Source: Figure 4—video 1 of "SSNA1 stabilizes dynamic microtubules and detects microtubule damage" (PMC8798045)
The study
The authors mix purified proteins in flow chambers, with no cells, and use TIRF microscopy at 35 °C to test what human SSNA1, a small coiled-coil protein that self-assembles into fibrils, does on microtubules. Tubulin is purified from bovine brain.

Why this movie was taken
It is part of the study of SSNA1-microtubule binding kinetics. Microtubules stabilized with GMPCPP, a GTP analogue, are attached to a coverslip and incubated with 2 µM SSNA1 labelled with Alexa Fluor 488 (the main text gives 1 µM for this experiment; the caption and methods give 2 µM). Three panels show the same field: left, microtubules (grey); middle, SSNA1 (grey); right, merge with microtubules red and SSNA1 cyan. The printed clock (min:s) runs from 00:00 to 05:00. The methods state one image every 5 s, but the file contains repeated frames, so the interval between distinct frames here is unsure. Scale bar 10 µm.

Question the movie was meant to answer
Does SSNA1 signal appear on stabilized microtubules, where along them, and how does it change with time?

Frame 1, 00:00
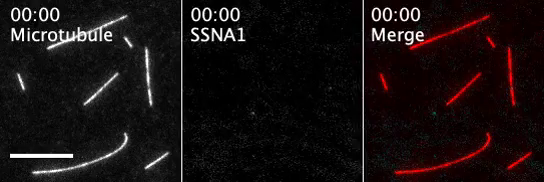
The system is a two-protein reconstitution: microtubules fixed to glass, and SSNA1 free to reach them from solution. Each microtubule is a hollow tube of αβ-tubulin dimers, stacked head to tail into protofilaments. GMPCPP hydrolyses very slowly, so the lattice stays close to its GTP-like state and neither grows nor shrinks appreciably. Any change in SSNA1 signal should therefore report SSNA1 binding, not tubulin turnover. SSNA1 is a small coiled coil that joins end to end into fibrils (shown for the C. elegans protein, PMC12350680), so it could coat a microtubule in two ways: molecules landing independently along the lattice, or bound molecules recruiting neighbours. The first should brighten filaments evenly and fastest at the start; the second should give patches that spread, or a lag before accumulation. Because TIRF excites only a thin layer above the glass, bound SSNA1 should stand out against the dissolved pool.

At time zero nearly all of the lattice is bare. Seven microtubules, from about 2 to 17 µm long, one of them sharply bent at one end, are labelled along their lengths, yet SSNA1 traces none of them. The exception is one SSNA1 spot on the upright microtubule, where its tubulin signal drops to roughly 60% of the neighbouring lattice. That dim stretch could be damaged or missing lattice, or just poorly labelled tubulin; if it is damage, SSNA1 may have found it first. Two more specks, one below the oblique microtubule and a fainter one above the bent one, lie off the filaments and are probably small aggregates or molecules stuck to glass.

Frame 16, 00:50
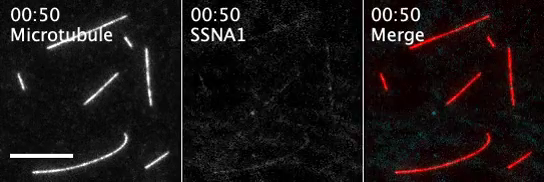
SSNA1 has begun to bind the microtubule lattice, slowly and sparsely. A faint SSNA1 trace follows the long bent microtubule by about 00:30, and by 00:50 weak, broken lines match most of the others, while the short one beyond the bend is barely above the haze. The signal already reaches into the curved end and shows no general preference for microtubule ends, so sites seem available throughout the lattice. Tubulin stays unchanged, so SSNA1 is joining existing polymer.

The strongest bound signal is still the spot at the tubulin-dim stretch of the upright microtubule. It stands above its surroundings in every distinct image so far and stays about half a micrometre long, close to the resolution limit. SSNA1 therefore loads this site ahead of ordinary lattice without visibly spreading from it.

At micromolar concentration, simple fast binding would probably level off within seconds. This gradual rise suggests slow association or neighbour-assisted assembly, but the signal elsewhere is too near noise to tell scattered landings from small growing patches. The diffuse SSNA1 haze also rises, so protein still arriving in the chamber or sticking to glass could contribute.

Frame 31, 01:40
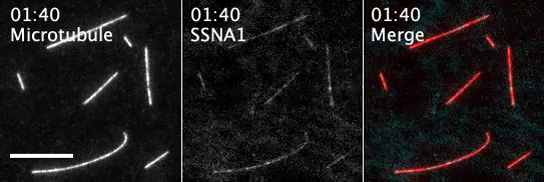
SSNA1 keeps accumulating on the stabilized lattice, and all seven microtubules now carry a faint trace of it. The filaments gain signal roughly in parallel, and they gained more in these 50 s than in the first 50 s, so loading is speeding up rather than levelling off. Independent one-step binding from a constant pool should be fastest at the start. The slow start therefore fits neighbour-assisted binding, but SSNA1 still arriving in the chamber would give the same shape. The filaments now stand out more clearly from the haze, so a rising dissolved or glass-stuck pool cannot explain the whole change. Bleed-through from tubulin is also unlikely, because tubulin was just as bright when this channel was blank.

The broken lines fill in along their lengths, and no front advances from an end. On the bent microtubule, the curved end loads within the range of the straighter stretches, so curvature has no clear effect. The spot at the tubulin-dim site of the upright microtubule persists and still stands well above its neighbours without spreading. SSNA1 thus binds at many sites, with this one favoured, rather than growing outward from a few large nuclei; any recruitment of neighbours acts over distances too short to resolve.

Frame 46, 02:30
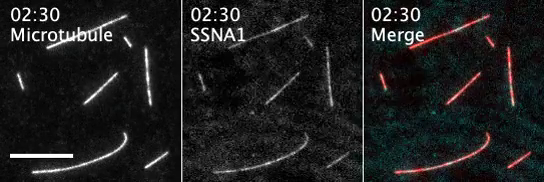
SSNA1 is now loading onto the lattice faster than before, and its coat is close to continuous at this resolution. The traces that were broken at 01:40 are mostly unbroken lines by 02:30, and the merge shifts from nearly pure tubulin toward mixed signal on most filaments. The gain over these 50 s is about twice that of the first 50 s, with no plateau. Loading that is slow at first and then speeds up does not fit one-step binding from a constant pool. It could come from bound SSNA1 helping neighbours to bind, or from the free concentration still rising as protein reaches the chamber. Fibril assembly is probably not essential for contact itself: a C. elegans SSNA-1 that cannot form fibrils still binds microtubules, though less than the full-length protein (PMC12350680).

The bend carries a continuous trace and gains signal at a pace similar to the straight part. The spot at the tubulin-dim site of the upright microtubule remains brighter than its neighbours even as the surrounding lattice fills in, though its contrast flickers. It has not spread, so it marks a preferred site rather than a nucleus for the whole coat. The compact off-filament spots do not elongate, and no SSNA1 fibril extends past a microtubule end, so visible assembly stays on tubulin.

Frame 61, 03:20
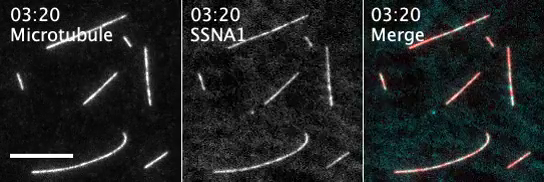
SSNA1 is still being added to the lattice at close to its previous pace, so binding has not reached equilibrium after more than three minutes. From 02:30 to 03:20 the SSNA1 trace strengthens on all seven microtubules, including the bend and the short filaments, and the merge moves closer to equal signal. If binding were simple and one-step, such a late rise would also mean that bound SSNA1 leaves slowly, staying for minutes, because fast exchange would have brought an early plateau. Multiple contacts, with tubulin and with neighbouring SSNA1, could probably hold it there, but release is not measured here.

The coat is uneven in a stable way. On the upright microtubule SSNA1 is strongest at its lower tip and at the spot seen since time zero, which still coincides with the dim tubulin. A companion movie of this study shows a similar pattern on purpose-damaged microtubules: after spastin treatment, SSNA1 collects in the gaps of the tubulin signal. This spot is therefore probably a lattice defect, although no damage was induced here. It stays compact, so SSNA1 does not visibly spread from it. Microtubule lengths do not change, so this loading neither shortens nor breaks these stabilized polymers. The off-filament spots stay compact.

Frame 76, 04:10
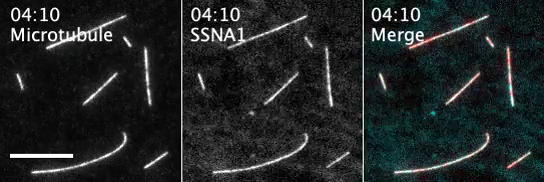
SSNA1 is still loading onto the lattice after four minutes, but the rate is falling. Between 03:20 and 04:10 the coat brightens by about a sixth, little more than half the gain of the 50 s before, and most of that comes before about 03:50. In the merge, the short isolated microtubule, the central oblique one and much of the bent one move from tubulin-dominated to nearly equal signal. Free sites may be running short, or release may be starting to balance binding.

Loading is not equal everywhere: the short microtubule beyond the bend holds about 30% less SSNA1 than the short isolated one and remains tubulin-dominated, as does one end of the long straight one. Patchy illumination is an unlikely cause for the two short ones, because the haze is brighter around the SSNA1-poor filament than around the SSNA1-rich one. Real differences in lattice structure, or in how close each filament lies to the glass, are possible. The upright microtubule keeps its compact SSNA1 spot at the tubulin-dim site.

Away from tubulin, the two off-filament spots persist, and the fainter one near the bent microtubule flickers. Both are probably small SSNA1 clusters on the glass. Neither extends into a visible fibril, so extended SSNA1 signal is still seen only along microtubules.

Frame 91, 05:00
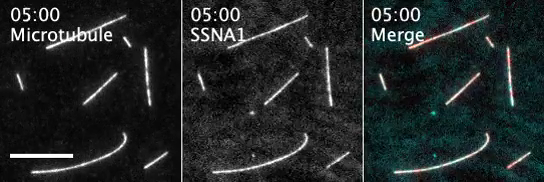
Net SSNA1 binding has almost stopped. From 04:10 to 05:00 the coat changes by only about 2%, within the flicker between moments, and all seven microtubules have flattened. The lattice may be nearing saturation, or binding and release may be coming into balance. Display limits are an unlikely cause, since the dimmest filaments flatten well below display white. SSNA1 supply to the glass has not ended either, because both off-filament spots keep brightening. Bleaching of bound SSNA1 could still offset new arrivals, so a true plateau is likely but not proved.

The short microtubule beyond the bend still holds less SSNA1 than the others, although it reached half of its own final level at about the same time as they did. Its low signal therefore reflects a smaller final amount, not a delay. The spot at the tubulin-dim stretch of the upright microtubule is still visible above the general coat after five minutes. It has been present since time zero without clearly widening beyond the resolution limit, which suggests a stable, local high-occupancy site.

The speck near the bent microtubule, faint since the start, is now clearer, probably as more SSNA1 joins a small cluster on the glass. Over five minutes, SSNA1 has coated existing lattice gradually along its length, without visible fibrils growing off it.

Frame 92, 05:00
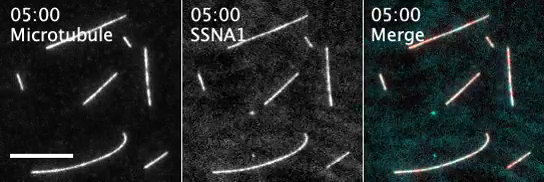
The SSNA1-coated lattice shows no change here. The clock still reads 05:00 and even the noise around the microtubules looks the same, so this is almost certainly the same image repeated. No time has passed for SSNA1 to bind or leave, and the match cannot count as evidence for a plateau.

The final state still shows SSNA1 along all seven microtubules, but in unequal amounts relative to tubulin. On the upright microtubule, SSNA1 is rich at the lower tip and at the tubulin-dim site, while the stretches between and above remain tubulin-dominated. The SSNA1 panel alone shows both bright regions, so they are not created by merging the channels. At the dim site, SSNA1 is high where labelled tubulin is low, as expected if it binds exposed or damaged lattice; a small SSNA1 cluster that happens to lie there remains possible. Whether the coat consists of separate molecules or short, laterally associated fibrils is below this resolution. Washing out free SSNA1 would test how tightly it is held; a longer recording, corrected for bleaching, would test saturation.

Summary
SSNA1 gradually coats microtubules that are themselves static. GMPCPP holds the lattice in a GTP-like state and tubulin signal and length stay constant, so rising SSNA1 signal reports protein joining existing polymer. At 00:00 the seven microtubules are bare except for one SSNA1 spot on the upright one, at a stretch where tubulin is dim. A faint trace follows the long bent one by about 00:30 and most others by 00:50. All seven carry SSNA1 by 01:40. Loading speeds up, is fastest between about 01:40 and 03:20, slows by 04:10 and is nearly flat to 05:00.

Binding builds along whole filaments in parallel, each reaching half its final level at about 02:05–02:20, without a front moving from an end or a visibly spreading patch. SSNA1 therefore probably lands at many sites. The slow start followed by faster loading fits neighbour-assisted binding, but SSNA1 still arriving in the chamber would look the same. The final coat is uneven, and no visible fibrils extend from it.

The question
Yes: SSNA1 appears on stabilized microtubules, along their whole visible length, including both ends and the bend, with no consistent preference for either. One tubulin-dim site on the upright microtubule is occupied first and stays brighter than its neighbours throughout. The 00:00 and 01:40 frames show the change from nearly bare to faintly coated, 03:20 shows a strong, nearly continuous coat, and 04:10 and 05:00 differ by about 2%.

The movie answers clearly whether and where SSNA1 binds, but only partly how binding changes with time. The late flattening is real in the images and is not a display limit; it could be saturation, balanced binding and release, or bleaching. Without several concentrations, a delivery control or a washout, the movie gives neither rate constants nor proof of cooperativity.

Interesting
1. SSNA1 may have found a lattice defect. Its earliest and most persistent bright spot on a microtubule sits where labelled tubulin drops to about 60% of the neighbouring lattice, and it stays compact. A companion movie shows SSNA1 gathering in tubulin gaps made by spastin, and cryo-electron tomography finds small holes in GMPCPP microtubules of other origin (PMC9788831). Confidence is moderate to low, because this is one site and could be a chance cluster. Counting SSNA1 spots at dim stretches on many untreated microtubules would test it.

2. Loading is slow and starts slowly for micromolar protein. I am confident of the shape, not its cause: neighbour-assisted assembly and slow delivery both fit. C. elegans SSNA-1 that cannot form fibrils still binds microtubules, though less (PMC12350680), so binding rates of such a mutant across concentrations, with a fast-binding control protein, could separate these.

3. Final SSNA1 amounts differ between microtubules although their timing does not. The short one beyond the bend ends about 30% below the short isolated one, despite brighter haze around it, so patchy illumination alone is unlikely. Protofilament number or distance from the glass might matter. Rebinding to the same microtubules after washout would test whether the pattern belongs to the lattice.

